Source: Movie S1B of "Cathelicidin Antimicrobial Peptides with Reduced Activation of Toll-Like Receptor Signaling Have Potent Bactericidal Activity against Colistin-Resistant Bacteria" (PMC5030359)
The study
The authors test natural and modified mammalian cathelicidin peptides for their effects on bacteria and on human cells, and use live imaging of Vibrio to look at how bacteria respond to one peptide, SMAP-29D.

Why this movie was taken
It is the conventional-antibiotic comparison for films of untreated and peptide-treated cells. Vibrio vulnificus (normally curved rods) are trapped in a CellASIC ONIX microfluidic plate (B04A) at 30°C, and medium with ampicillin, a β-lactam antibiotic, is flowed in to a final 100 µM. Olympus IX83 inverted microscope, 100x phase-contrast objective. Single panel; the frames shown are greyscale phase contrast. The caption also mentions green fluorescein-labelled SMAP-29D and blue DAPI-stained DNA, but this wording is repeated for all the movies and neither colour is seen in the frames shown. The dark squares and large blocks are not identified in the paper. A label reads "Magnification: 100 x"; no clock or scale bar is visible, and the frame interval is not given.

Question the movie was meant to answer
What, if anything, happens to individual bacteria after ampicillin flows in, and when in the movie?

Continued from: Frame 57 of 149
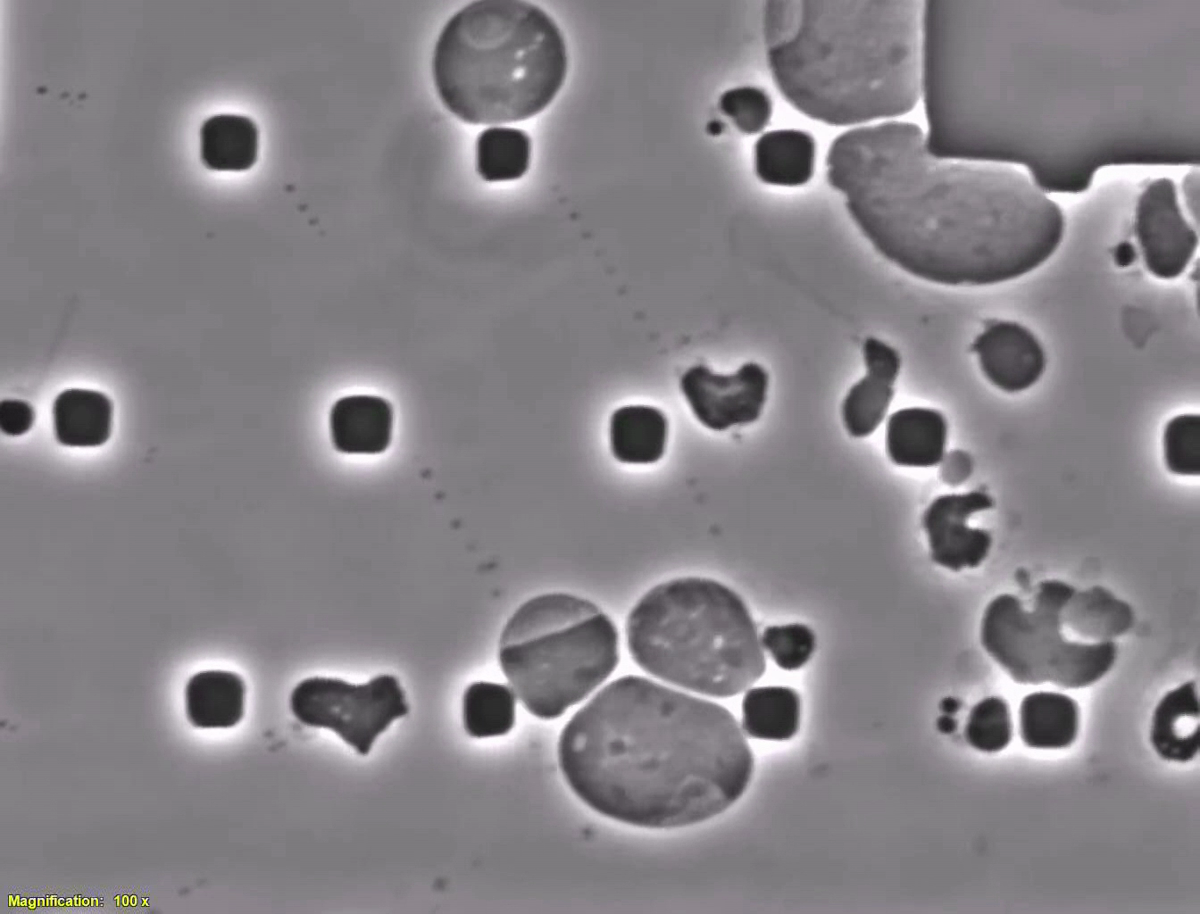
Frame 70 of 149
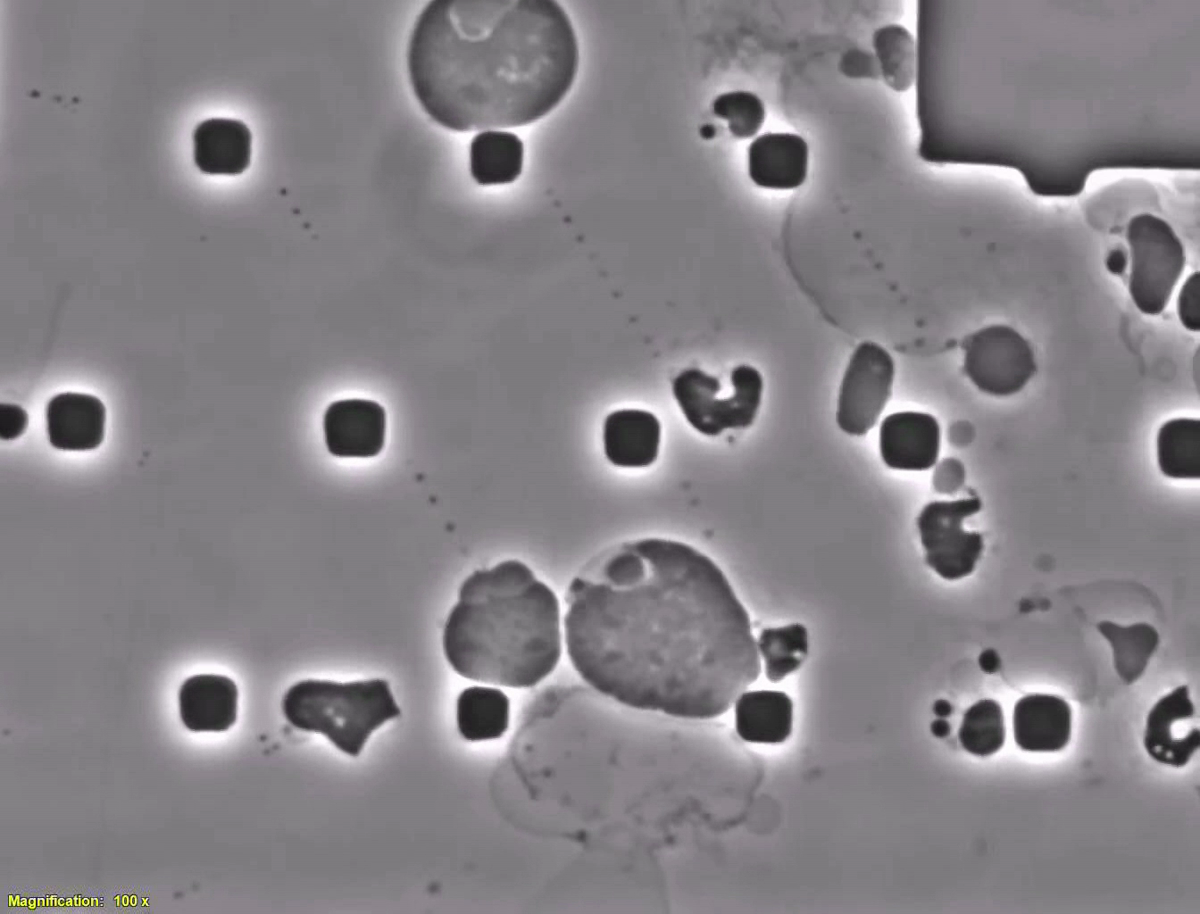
The largest spheroplasts are now bursting, the clearest wholesale lysis so far. The upper block cell gives way to granular debris between frames 59 and 60. Its neighbour spreads into the space, turns irregular at frame 69 and has vanished by frame 70, leaving a faint curved envelope. The largest cluster cell becomes lobed at frame 64, still phase-dark, and is a pale ghost with a crumpled outline by frame 65, so most of its cytoplasm escaped within one frame. Continued swelling probably stretched membranes beyond what they could bear. The upper cell, about three-fifths of that cluster cell's projected area, still survives and grows, which fits a limit set by size.

The left cluster cell instead sheds its pale cap by frame 59 as a vesicle that stays attached, with a second beside it, and keeps a dense body. The outer membrane probably pinched off and resealed, leaving the protoplast closed. Between frames 68 and 70 these vesicles shrink, darken and press against the cell. The right cluster cell expands as its bright spots give way to a larger vesicle-containing pocket by frame 66. The C-shaped cell falls apart in stages, ending as a faint ghost with a dark remnant. Several small dark bodies change little, so antibiotic damage is not leading every cell to lysis on the same schedule.

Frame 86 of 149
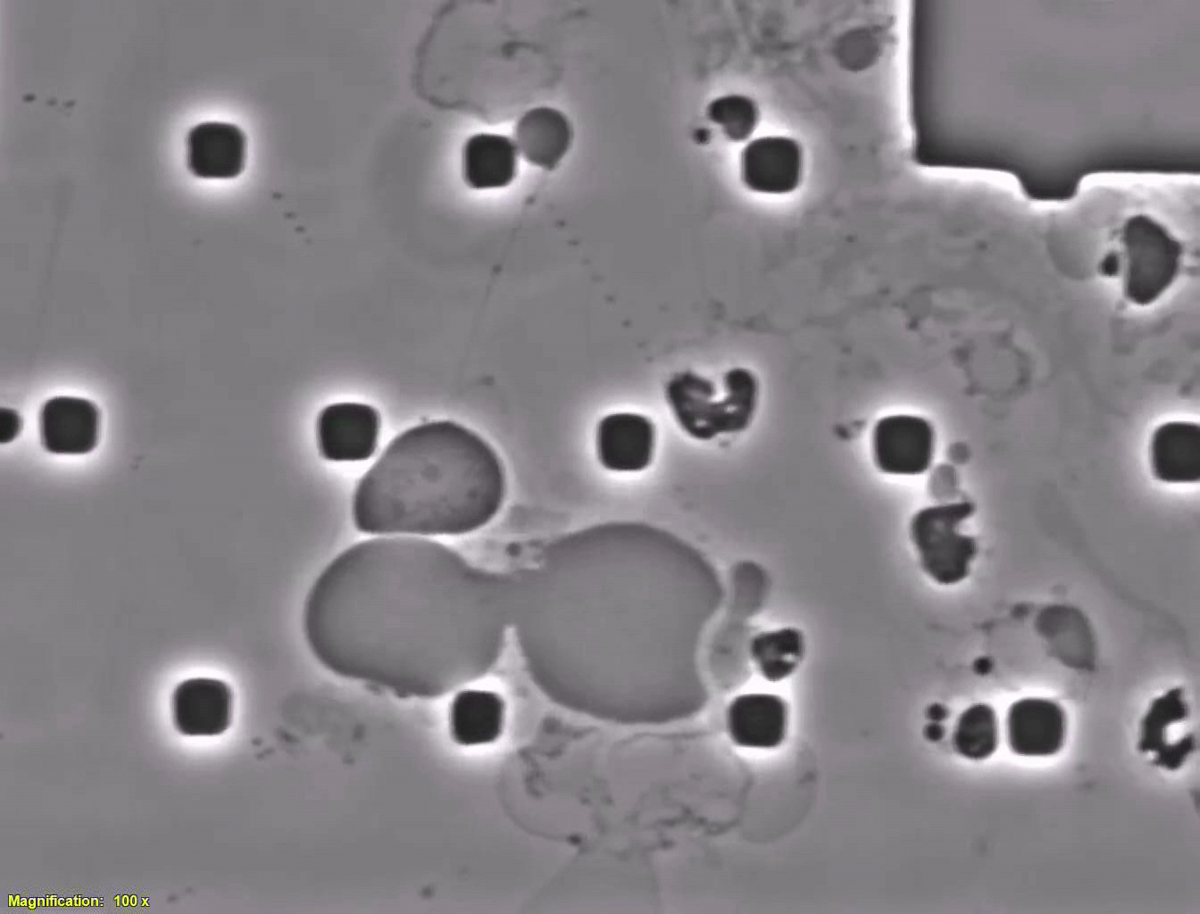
Lysis now reaches contracted cells as well as swollen ones, so contraction does not guarantee survival. The lobed body at lower left and the round cell between the block and the right-hand square had both shrunk and darkened much earlier, yet both become ghosts between frames 70 and 71. The round one had slowly re-expanded by about 30%; the lobed one had barely grown, so swelling is not required. The rejoined cell at the right-hand square rounds up and pales until frame 76, and by frame 77 only a stub remains; it probably burst, though detachment is possible. The upper cell becomes scalloped at frame 75, holds a bright vacuole-like space by frame 76 and is a ghost by frame 79.

The lobed cluster cell still carries a sphere, probably one of the vesicles from its cap. The sphere is pulled away and lodges near the upper square by frame 78, joined by a fine thread. The thread draws its attachment point into a cone, as happens when fluid membrane is pulled into a tether, probably here by flow.

Its huge neighbour gains bright spots by frame 82, then between frames 83 and 84 spreads past the square into two lobes, displacing the lobed cell, and is smooth and uniform by frame 85. The outer membrane probably tore and freed the protoplast, but internal membranes mixing, or partial fusion, could also explain this. Its retained contrast argues against complete lysis. Several small dark cells persist.

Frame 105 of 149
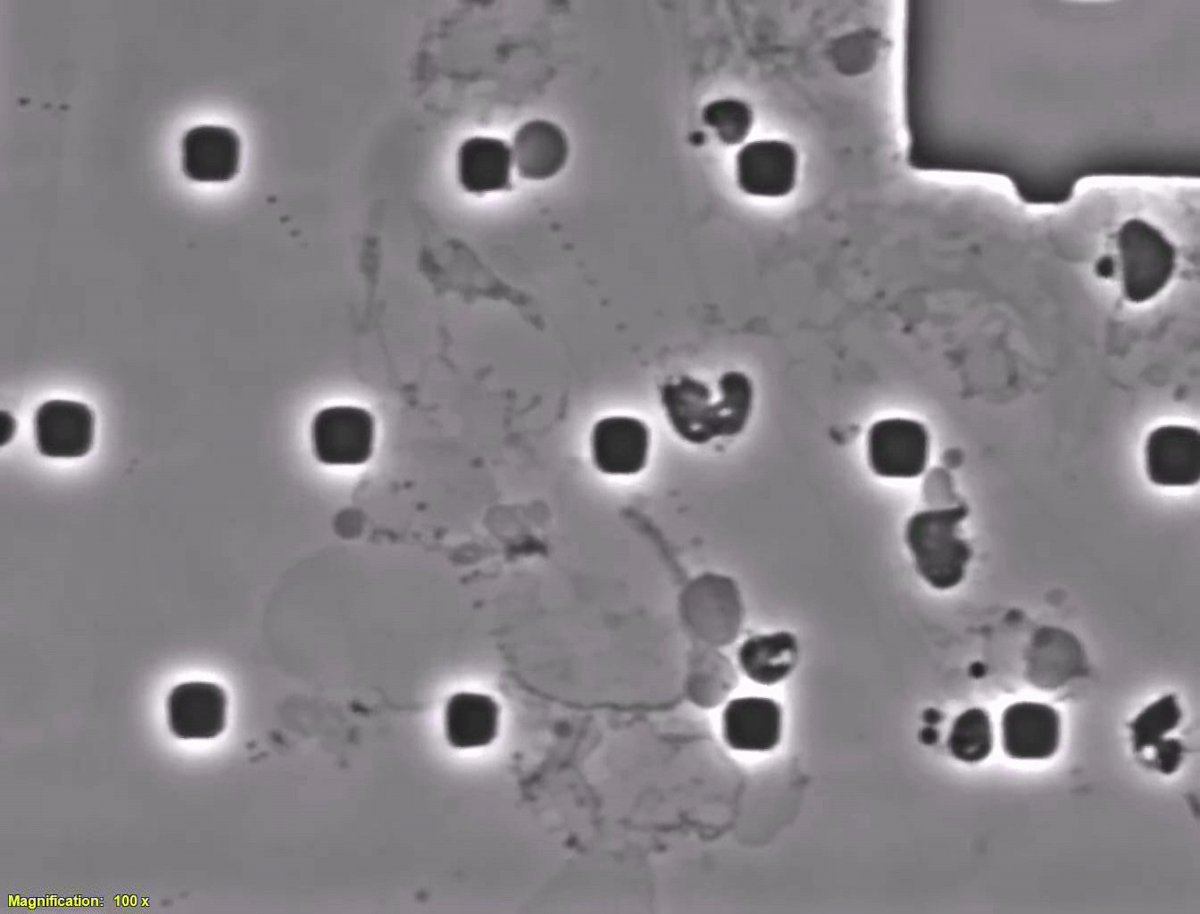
The last two large cluster spheroplasts now lyse, one after the other. The two-lobed body widens its neck by frame 89, then both lobes lose most of their contrast together between frames 90 and 91. This suggests one continuous cytoplasm that emptied when its membrane failed. A wrinkled envelope lines the right lobe's site, while most of the left leaves only a faint, smooth disc. That fits my earlier idea of a protoplast squeezing out through torn outer membrane, though fusion is not excluded.

The neighbouring cell's tether gives way first: the thread is reduced to a fragment at frame 87, and by frame 88 both the cell and its distant sphere have lost their cones, as expected when a pull is released. The cell rounds up by frame 92, once the emptied body no longer presses on it. At frame 93 it is suddenly ragged, with a bright vacuole-like space and a new strand drawn from its edge, and by frame 97 it is debris. The earlier upper cell followed the same sequence, so scalloping here was probably a late step before rupture.

Vesicles beside the emptied body round up and swell. Several small dark cells still persist, little changed.

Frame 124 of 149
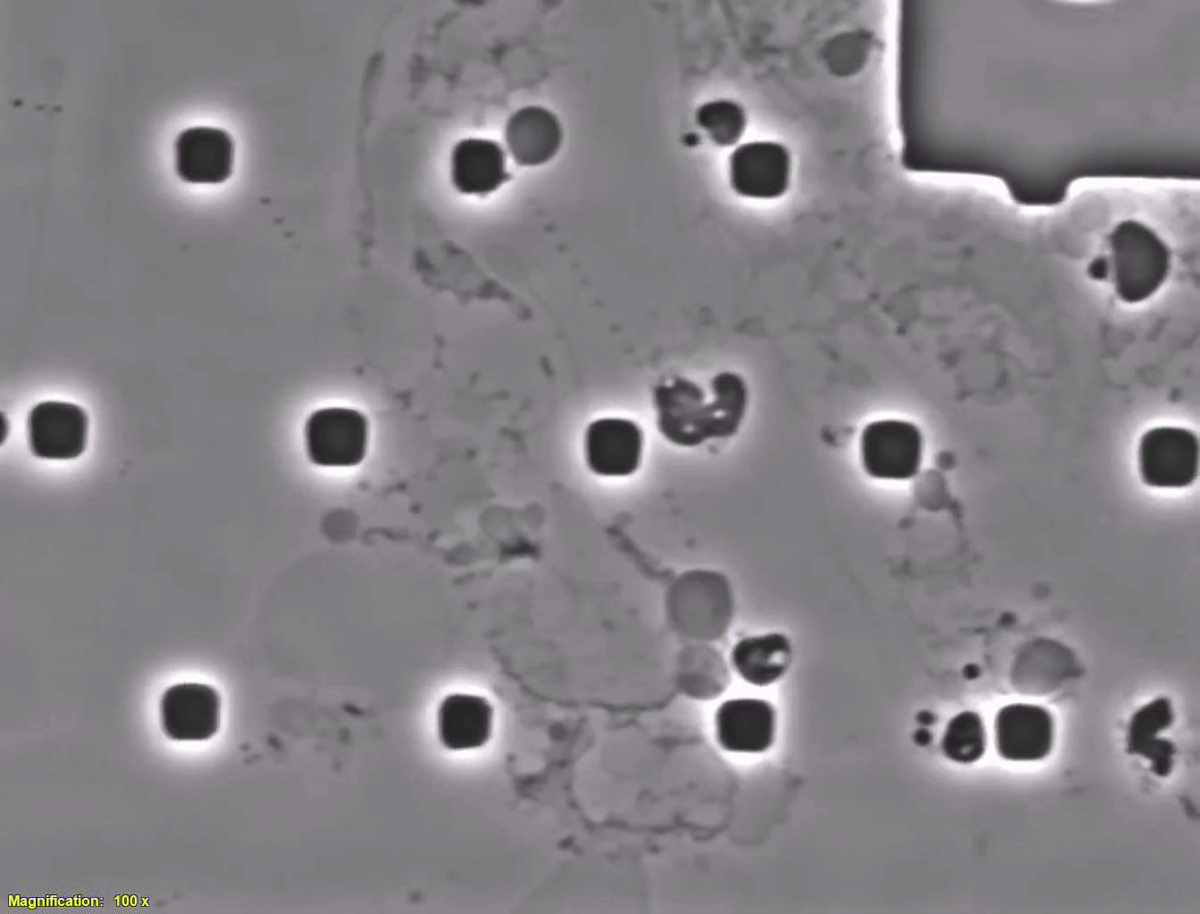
Lysis has slowed to isolated events, with one clear new failure. The ragged cell hanging below the right-hand square keeps its dense body through frame 109, then at frame 110 is a granular ghost with a strand of envelope. Loss of contrast within one frame suggests that its inner membrane ruptured and its cytoplasm escaped. This cell had stopped swelling long before, another sign that a compact, dark body can still lyse.

The pale vesicle that joined this cell to the square survives the rupture and becomes rounder, probably because the cell no longer pulls on it. Its survival implies a separate, sealed membrane compartment, which strengthens the earlier idea that at least some pale pockets are closed off from the cytoplasm.

The ragged cell at the lower right loses its bright spots by frame 124 and becomes an indented, uniformly dark body, perhaps because its vacuole-like spaces opened outward. The scalloped cell beside the central square, the block cell and several smaller bodies keep their contrast. They have therefore not lysed wholesale, but phase contrast cannot show whether they are alive.

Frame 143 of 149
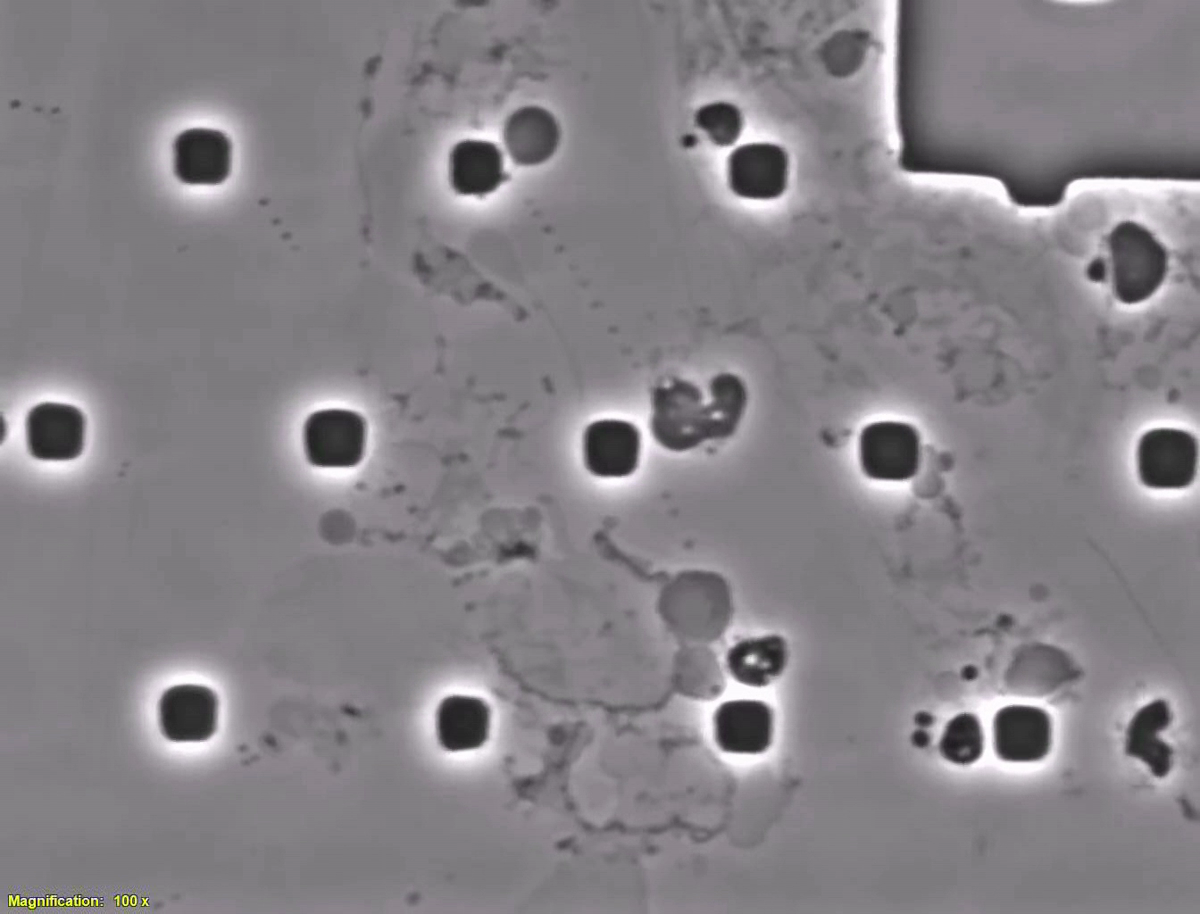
The population has nearly stopped changing: no cell that still held dense contents lyses between frames 124 and 143. Most cells able to swell to rupture have probably already done so. The compact survivors may have stopped growing, so they no longer carry out the wall synthesis and swelling that drive ampicillin killing, but they could equally be dead and simply unlysed.

Slow remodelling continues inside some of them. The scalloped cell beside the central square becomes somewhat paler and fuller, with softer indentations, suggesting gradual water uptake or slight leakage; similar changes came before rupture in larger cells. In the small cell above the lower central square, one bright vacuole-like space gives way to several spots around frame 133, through rearranged internal membranes or simply rotation of the cell.

The vesicle left by the last lysed cell narrows and slips along its square by frame 137, so it is deformable and still closed. The block cell and the pale spherical vesicles barely change.

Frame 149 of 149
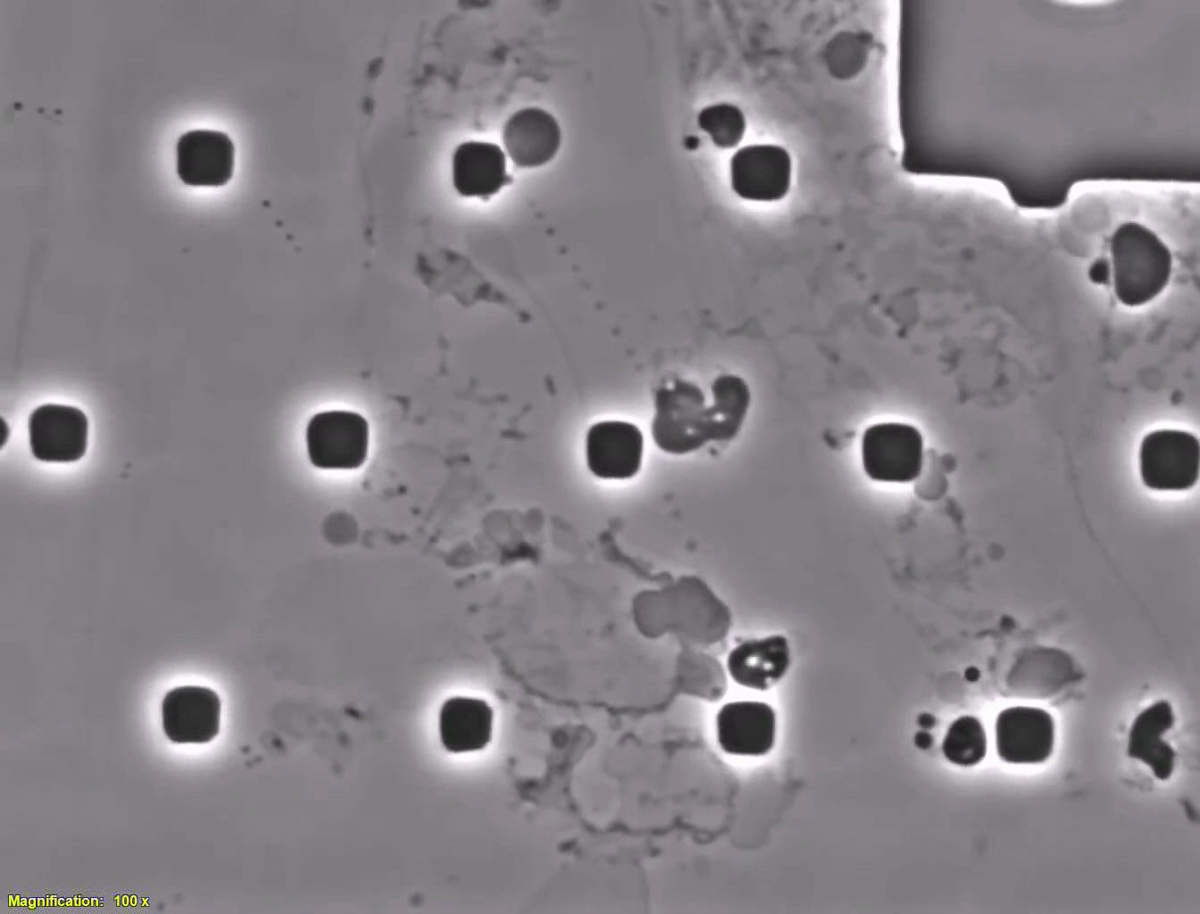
The surviving cells hold steady to the end, with no new lysis, but one of the pale vesicles left among the ghosts above the lower central square suddenly gives way. It stays nearly round through frame 147, pushes a lobe over the neighbouring ghost by frame 148, and is irregular and notched by frame 149. Its even contrast persists, so its contents have mostly been redistributed rather than lost. Probably part of its bounding membrane tore or came unstuck, letting a still-closed inner compartment spread out, much as the two-lobed body did before it emptied; merging with neighbouring membrane is also possible. The smaller vesicle attached below narrows as this happens, suggesting it is being pulled.

These vesicles are therefore not as settled as I suggested at frame 143. The scalloped cell, block cell and compact bodies remain phase-dark, so even this late ampicillin has not lysed every cell, though their viability is unknown.

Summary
Vibrio holds its rod shape with a peptidoglycan wall that must be cut and rebuilt as the cell grows. Ampicillin is known to block the crosslinking, so cutting should leave weak points that turgor pushes open. The cells match this: intact rods at frame 1 bulge by frame 9, often near mid-cell, as in penicillin-treated V. cholerae (PMC4401780). By about frame 14, nearly all cells in clear view have extruded round bodies, which swell as most rod remnants shrink (frame 23).

These spheroplast-like cells then diverge. Some contract abruptly into dark, compact bodies, the first at frames 15 and 23 and more at frames 25–31. Others enlarge greatly, many with pale compartments that are probably swollen periplasm or sealed vesicles (frames 36–57). Apart from one early ghost at the edge (frames 17–19), wholesale lysis runs mainly from frames 59 to 97 and takes both giants and some contracted cells, with one late lysis at frames 109–110. Several phase-dark bodies remain at frame 149. The giants' failure fits continued expansion without a load-bearing wall until the membranes rupture.

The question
The movie answers partly. It clearly shows what happens to individual cells: bulging by frame 9, extrusion mostly at frames 6–14, swelling and contraction from then to about frame 57, and lysis mainly at frames 59–97. The response is therefore staged and uneven, with compact bodies still unlysed at frame 149.

The movie does not show when ampicillin arrived, and without a clock or frame interval the delays cannot be given in minutes. It contains no untreated cells, but in the companion film without drug the rods keep their shape and multiply until they fill the chamber, so the device alone does not cause these changes. Linking them to ampicillin rests on that comparison and known β-lactam action. Phase contrast cannot tell whether the survivors are alive.

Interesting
First, wall-damaged cells enlarge enormously between frames 23 and 68 while staying phase-dark, the giants reaching roughly 20–35 times the projected area of a starting rod. They probably keep making membrane and cytoplasm, rather like L-forms, though in V. cholerae such spheres did not divide under the drug (PMC4401780). Confidence is moderate because flattening and water uptake also add area. Measuring cell height and dry mass, with and without the lipid-synthesis inhibitor cerulenin, would separate these.

Second, contraction delays lysis in some cells but does not prevent it. Of the cells that shrank and darkened, two became ghosts at frames 70–71, one after re-expanding and one with little growth, while others stay dark to frame 149. Loss of the outer envelope or arrested growth might explain the survivors. The divergence is certain, the cause is not. Membrane-potential and permeability dyes, followed by ampicillin washout, would test viability and regrowth.

Third, pale compartments form beside dense cell bodies, and some outlive their cell (frames 36–57 and 110–149). In V. cholerae spheres, fluorescent markers show the periplasm gathered into one such compartment (PMC4401780), so some here are probably swollen periplasm and others sealed vesicles. I am fairly confident they are membrane-bound, less so of their origin. The same periplasmic and cytoplasmic markers, with inner- and outer-membrane labels, would identify them in V. vulnificus.

